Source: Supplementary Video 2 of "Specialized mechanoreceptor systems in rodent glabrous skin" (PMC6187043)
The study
The authors record from single sensory nerve fibres in ex vivo skin-nerve preparations from mice (C57BL/6J), comparing touch receptors of forepaw glabrous (non-hairy) skin with those of hindpaw glabrous and hairy skin.

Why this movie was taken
It shows the set-up for stimulating one fine hair in the middle of the hindpaw glabrous skin while recording from a D-hair receptor, a sensitive touch receptor. Main picture: stereomicroscope view, with the hair and the glass capillary (tip about 150 µm) that holds and moves it labelled at the start. Top left: red trace of the nerve recording, where tall spikes are action potentials. Bottom left: four arrows for movement direction; which arrow points to toes or heel is not stated. The rest of the frame is black. The general protocol used steps of about 6.3 µm, 8 to 128 per movement, at 3200 steps per second. No fluorescent marker, scale bar or clock.

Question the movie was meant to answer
How does the receptor fire when its hair is moved along each of the four directions?

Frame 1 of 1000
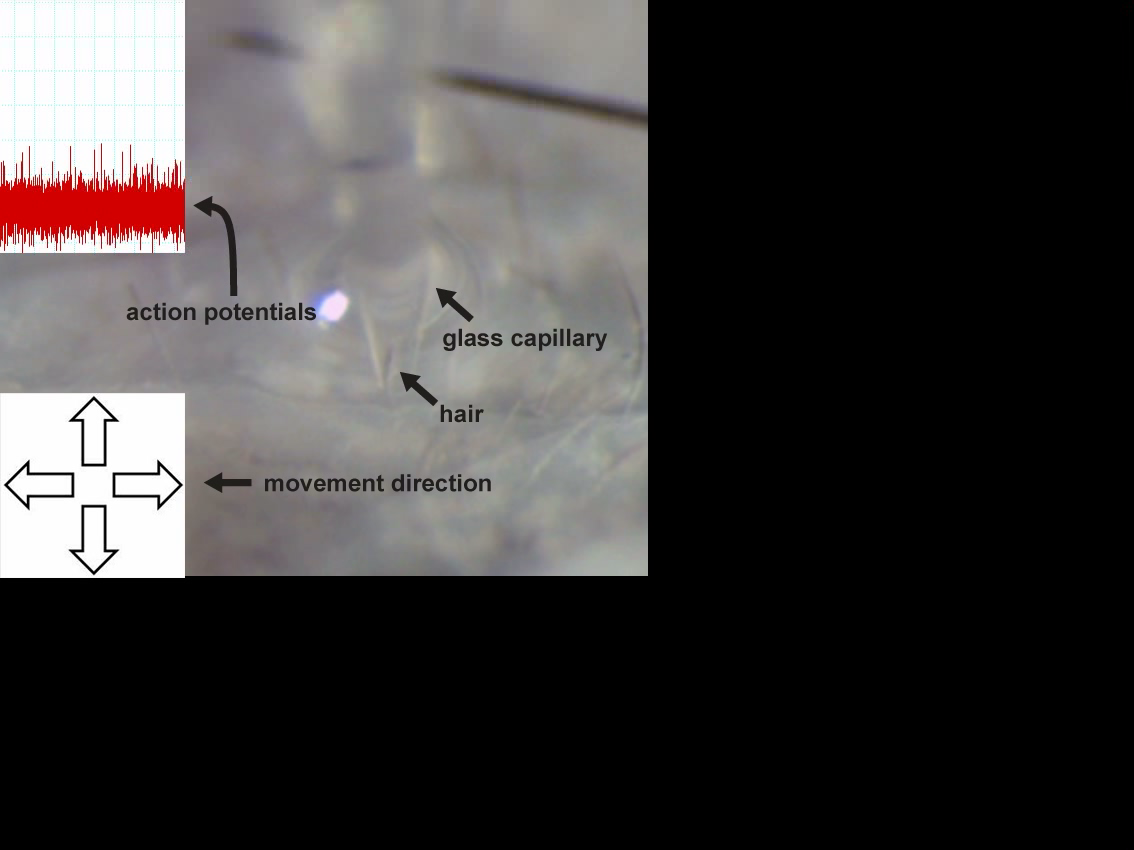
A D-hair receptor, one of the most sensitive touch receptors known, is being prepared for a test at its own hair, which emerges from the middle of the hindpaw glabrous skin and sits in the mouth of a glass capillary. The shaft acts as a lever: bending it should strain the sensory endings around the buried follicle. In other hairy skin, these are lanceolate endings of thinly myelinated Aδ fibres, lined up along the follicle; strain opens mechanically gated channels, depolarises the ending and sends action potentials along the axon. D-hair receptors typically fire while a hair moves and fall silent when it is held still, so they report motion more than position. In mouse back skin, such endings cluster on one side of the follicle and prefer one deflection direction; whether this paw receptor does so is what moving the hair along four directions can test.

For now the receptor appears to be at rest. No direction arrow is filled, and the nerve trace is a dense noise band with scattered small peaks but no clear tall spikes. Those peaks could be noise or activity in other fibres. The quiet baseline suggests that the capillary's hold alone is not driving sustained firing.

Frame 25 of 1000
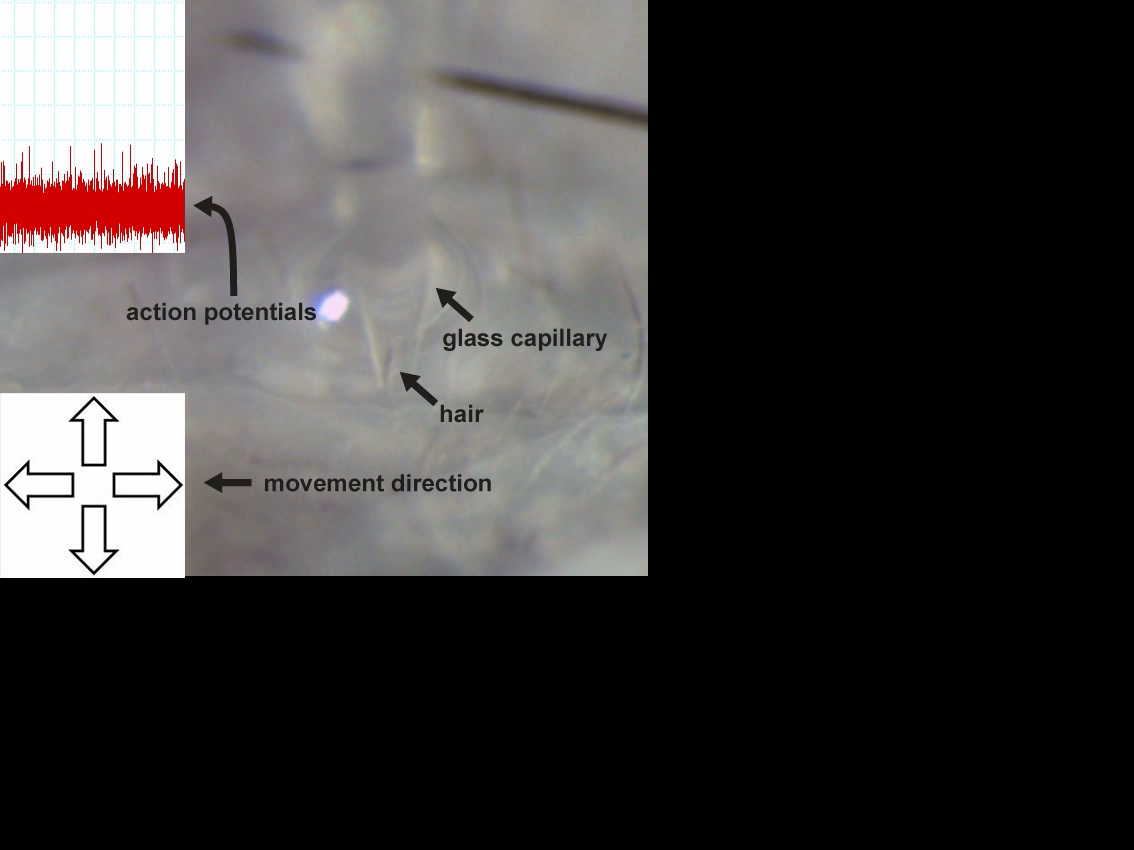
The receptor shows no new behaviour here: the hair stays at the same angle in the capillary mouth, no direction is marked, and no tall spike appears. This is not evidence of continued silence, though, because the nerve trace repeats peak for peak, as does the view of the skin. The opening is probably a held still that gives time to read the labels, so no new stretch of nerve activity has been shown.

My earlier inference that the capillary's hold does not drive sustained firing therefore rests on that single stretch of recording. Whether the ending stays silent under a steady hold, as a rapidly adapting D-hair receptor should, can only be judged once the trace starts to advance.

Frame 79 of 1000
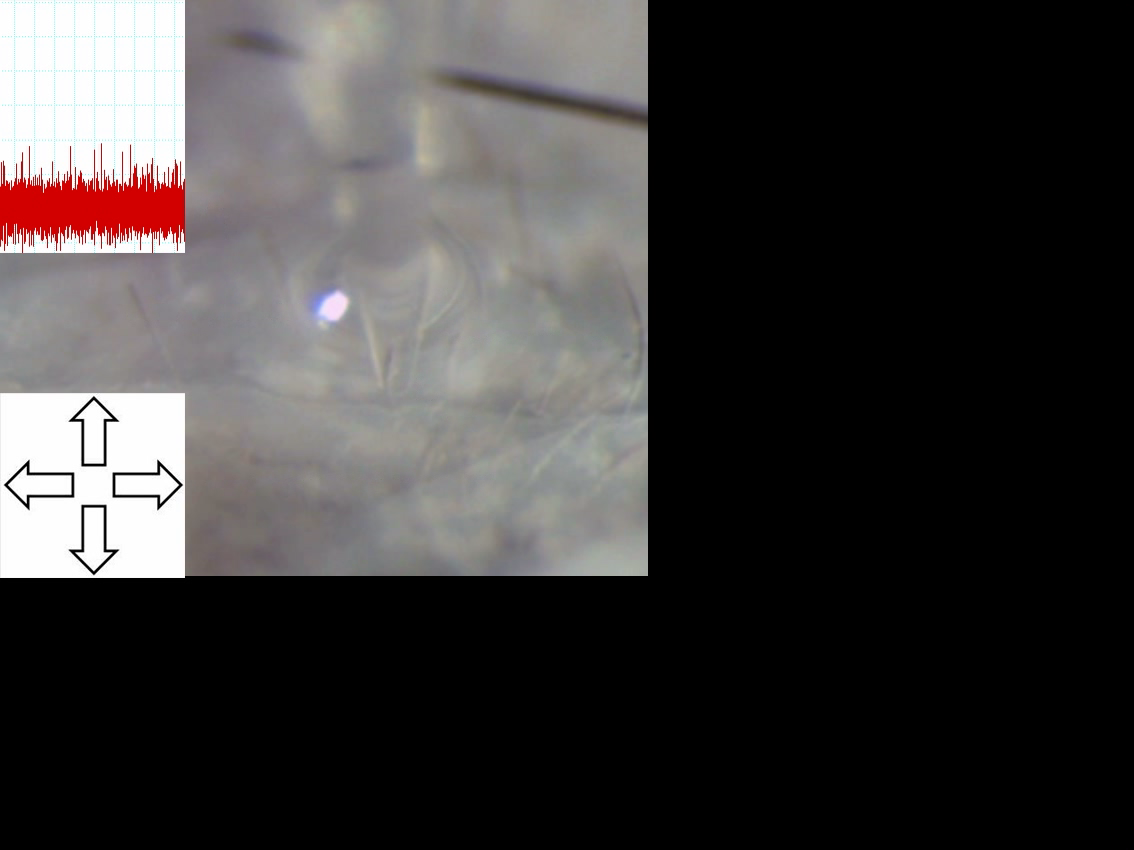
The receptor still shows no new behaviour: its hair keeps the same angle in the capillary mouth, the skin around its base is undistorted, and no direction is marked. The nerve trace again repeats peak for peak, so although the labels have gone, no fresh stretch of nerve activity has been shown and the ending's silence under a steady hold remains untested.

The unchanged hair angle does give a starting position against which later bending can be judged. Other thin shafts, probably neighbouring hairs, stand outside the capillary, so the coming movement should load mainly this one follicle. That matters because a single D-hair axon in hairy skin typically supplies many follicles. Moving one hair would therefore test the directional response at one site, rather than the summed input from the whole receptive field.

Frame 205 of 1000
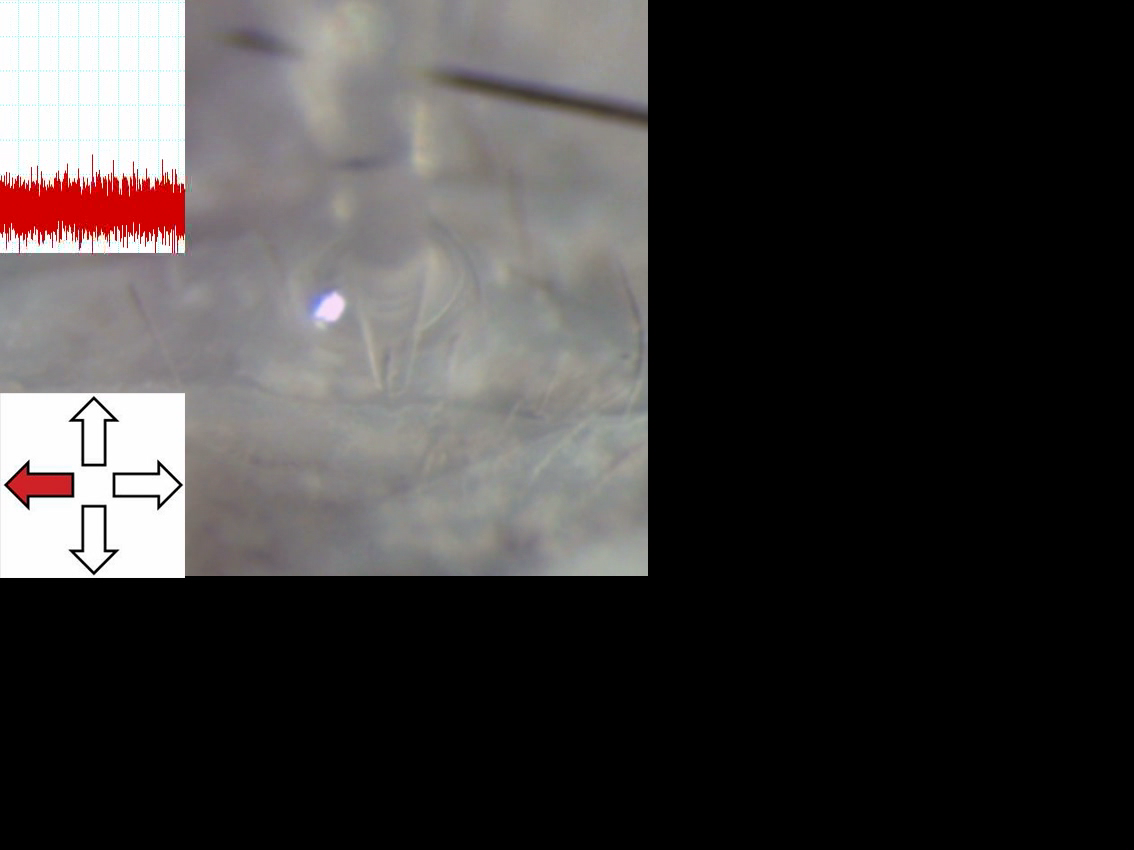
The D-hair receptor stays silent while its hair is held still, which can now be judged because the nerve trace is advancing with fresh recording and still shows no tall spikes. This supports my first inference: steady contact with the capillary does not drive sustained firing, as expected of an ending that signals motion. The scattered small peaks also thin out and shrink before any movement, so they are not a response to the stimulus. They may be fading background activity in other fibres, or just noise.

The first test is now starting: one direction is marked, and the capillary has shifted slightly that way with the upper part of the hair, while the surrounding skin hardly moves. The shaft should be starting to lever against its follicle, yet no spike has appeared. The strain may still be below the ending's threshold, or the displayed trace may lag slightly behind the movement, so this early silence says nothing yet about directional preference.

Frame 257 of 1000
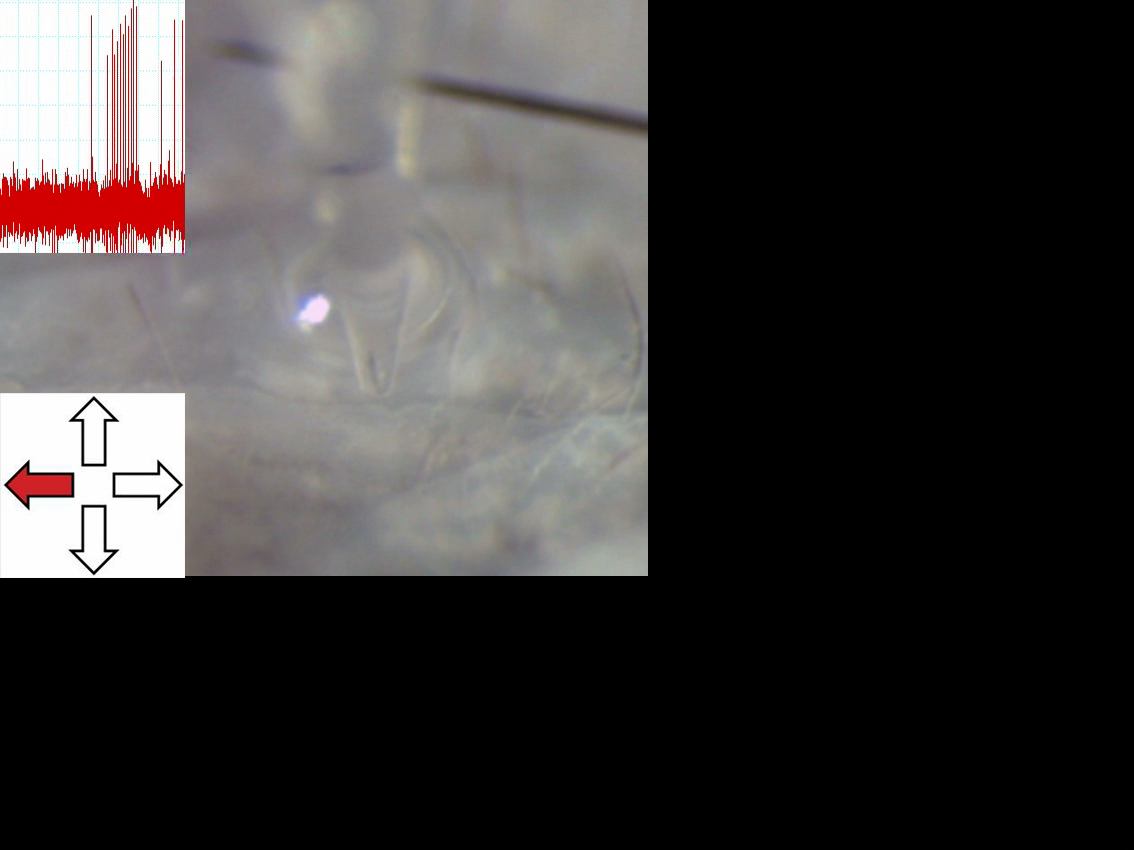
The D-hair receptor has now answered its first test with a burst of action potentials. As the capillary carries the hair farther in the marked direction, one isolated tall spike appears, followed by a dense train of roughly ten. Neighbouring hairs and skin stay almost still, so the drive comes mainly from this one follicle. Levering of the shaft probably strains the endings enough to open mechanically gated channels, and the continuing movement keeps renewing that strain.

The train stops at about the time the capillary comes to rest, and a clear silent gap follows although the hair remains displaced: the motion-sensitive, rapidly adapting behaviour expected of a D-hair. Three more widely spaced spikes then appear with little visible movement. They could reflect tissue creep, vibration or the beginning of another step, so silence during the hold is not complete. Spike heights vary, so attributing them all to one fibre is probable rather than proven. This direction is effective; preference needs the other three.

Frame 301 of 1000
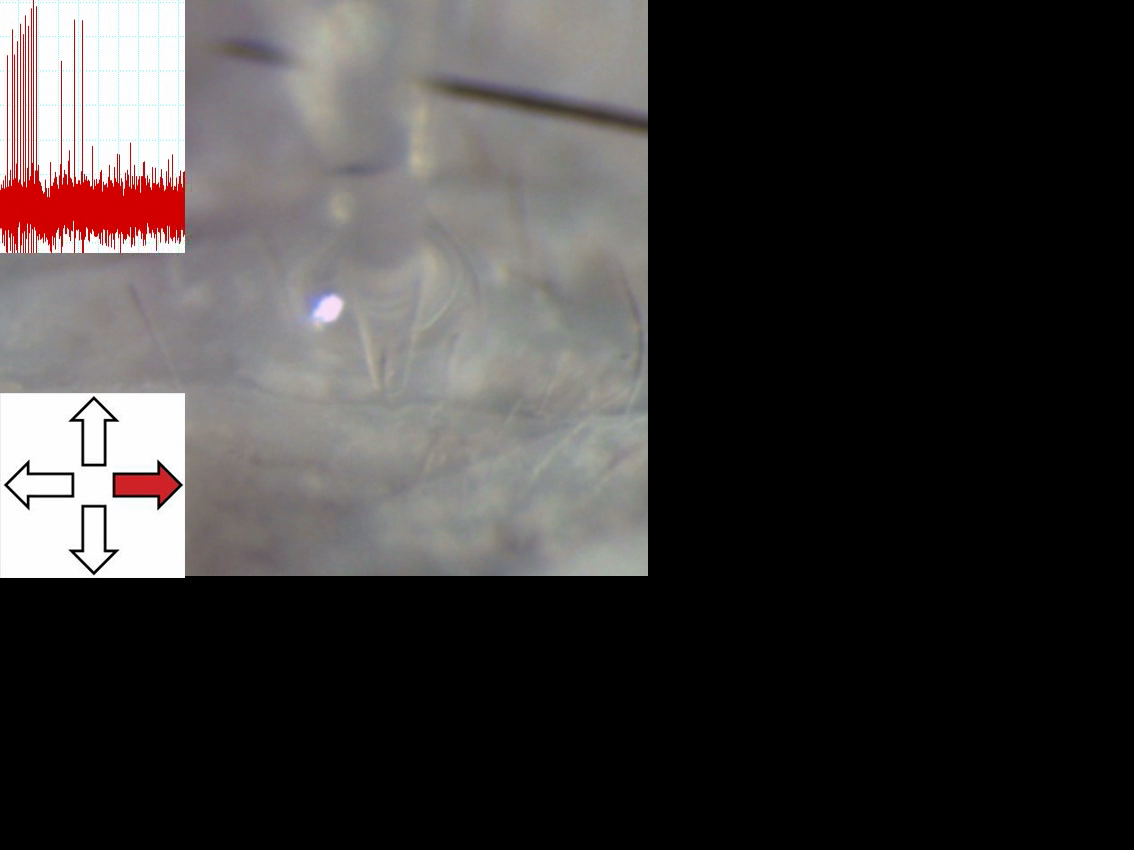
The D-hair receptor has stopped firing and stays silent while its hair is carried back toward its starting posture. The last of the three late spikes is followed by a stretch of nerve recording without tall spikes, first while the capillary is nearly still and then while it retraces about three quarters of the first displacement. The hair loses most of its lean, and the surrounding skin hardly moves. No further movement in the first direction followed those late spikes, so another step is now an unlikely cause; settling of the tissue or slow relaxation of the follicle fits better.

Silence on this reversal could mean that the movement is unloading endings strained by the first bend, or that the endings respond poorly to this direction. The hair has not yet passed its starting position, so the two cannot be separated. A directional preference is therefore only a possibility until the movement continues beyond that point and any display lag has passed.

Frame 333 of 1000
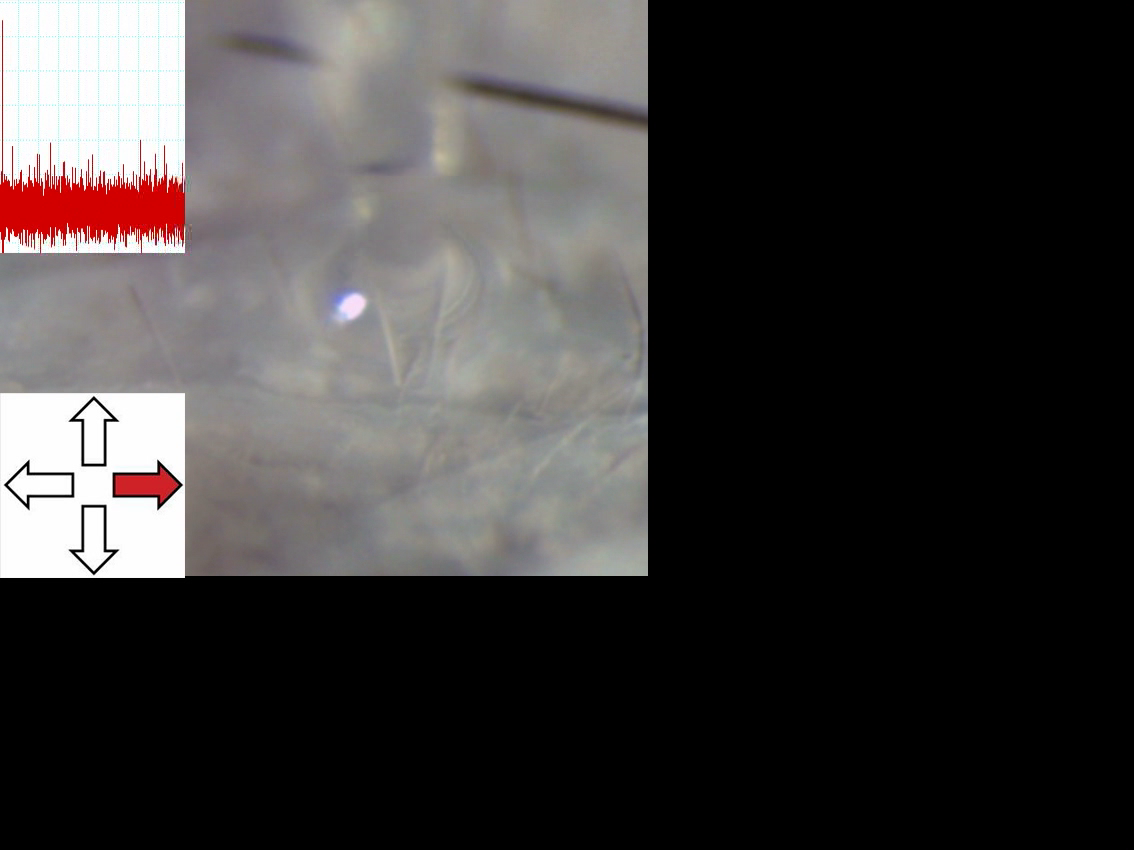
The D-hair receptor stays silent even though its hair has now been carried past its starting position and bent the other way. The capillary crosses the place where it stood before the first test early in this interval. It ends almost as far beyond it as the first test went in the opposite direction, with the hair now leaning to the other side inside the glass tip. The last spike of the earlier response has scrolled to the edge of the trace, and everything after it is background-like.

Undoing the first bend can therefore explain only the early part of this silence. In the first direction the axon fired before half of a similar displacement was reached, and the present movement is not slower, so these endings are probably less sensitive to bending this way. Such a preference would fit endings clustered on one side of the follicle, as in mouse back skin, where D-hair endings form a half-circle and favour one stroking direction (PMC10134579). Channels or axon still recovering from the burst, or follicle tissue that had crept during the hold, could also contribute.

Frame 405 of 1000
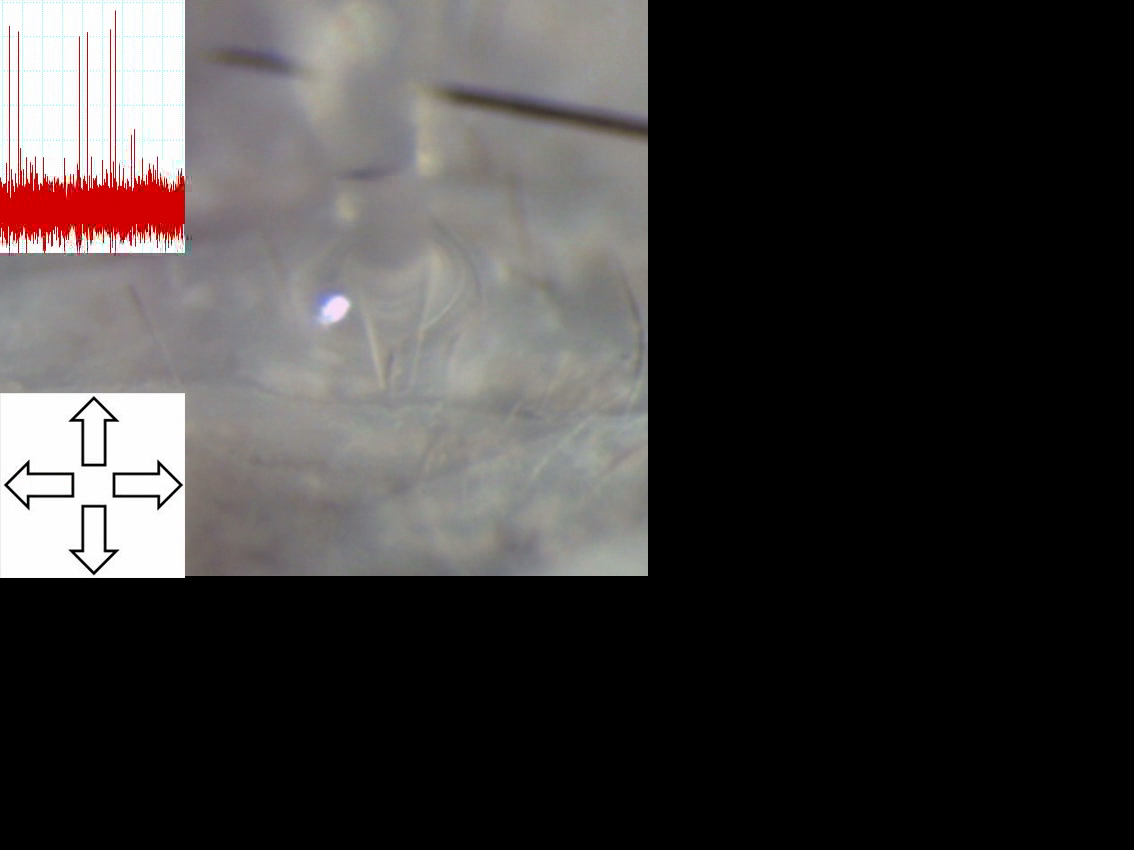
The D-hair receptor can fire in both directions along this axis, but not equally. As the capillary carries the hair to the end of the reverse movement, slightly farther from the starting position than the first test went, a single pair of tall spikes breaks the silence. When the capillary turns back toward the first tested direction, two more pairs follow while the hair is moving and before it has regained its starting position. After that no tall spike appears, the marker clears and the capillary nearly stops, again matching a receptor that reports motion rather than position.

The late pair rules out complete insensitivity to the reverse direction; probably this bend needs a larger deflection to bring the axon to threshold. The return fires even though it only undoes a bend, whereas the earlier return from the opposite side was silent, so unloading does not by itself silence the endings. Movement in the first tested direction seems the more effective, whether it loads or unloads. In isolated rat whisker follicles, rapidly adapting receptors likewise fire on deflection, return or both, depending on the angle (PMC9721307). Two later, much shorter peaks may belong to another fibre.

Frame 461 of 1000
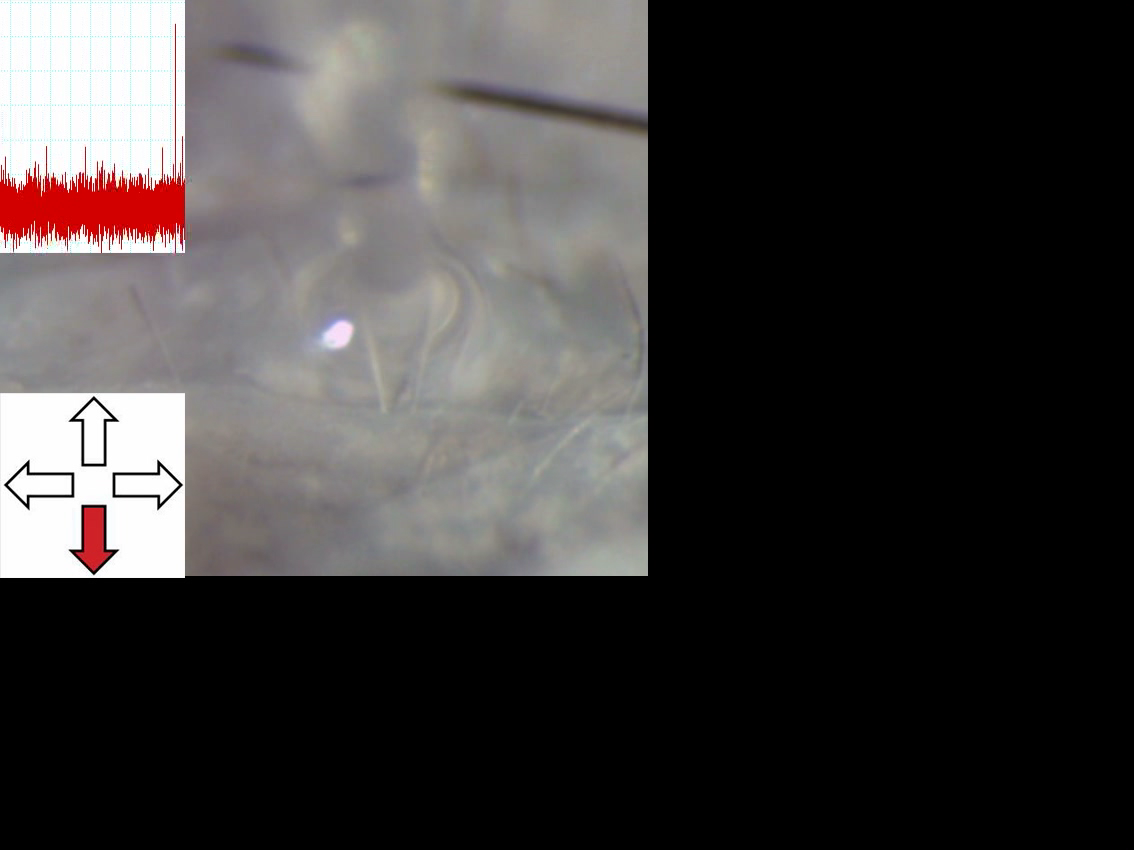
The D-hair receptor begins to answer the newly marked movement with a single tall spike, but only after a long silence. The hair sets out close to its starting posture, and the glass tip then moves fairly steadily along the line of the shaft until it overlaps the skin at the hair's base in this view. Neighbouring hairs and more distant skin stay almost still. All the earlier spikes scroll away, leaving small, background-like peaks until the new spike appears at the leading edge of the trace.

Motion alone again fails to fire the ending at once. Little earlier bend was left to undo, so unloading is a weak explanation here. The spike comes only once the glass is farther from its starting position than in any earlier movement, which suggests a high threshold for this direction. Part of the early travel may also be taken up as the glass slides along the shaft with little bending, leaving the mechanically gated channels closed. A slow pace could add to the delay, since D-hair receptors are known to be velocity-sensitive. Whether this spike opens a train, as in the first test, will show how effective the direction is.

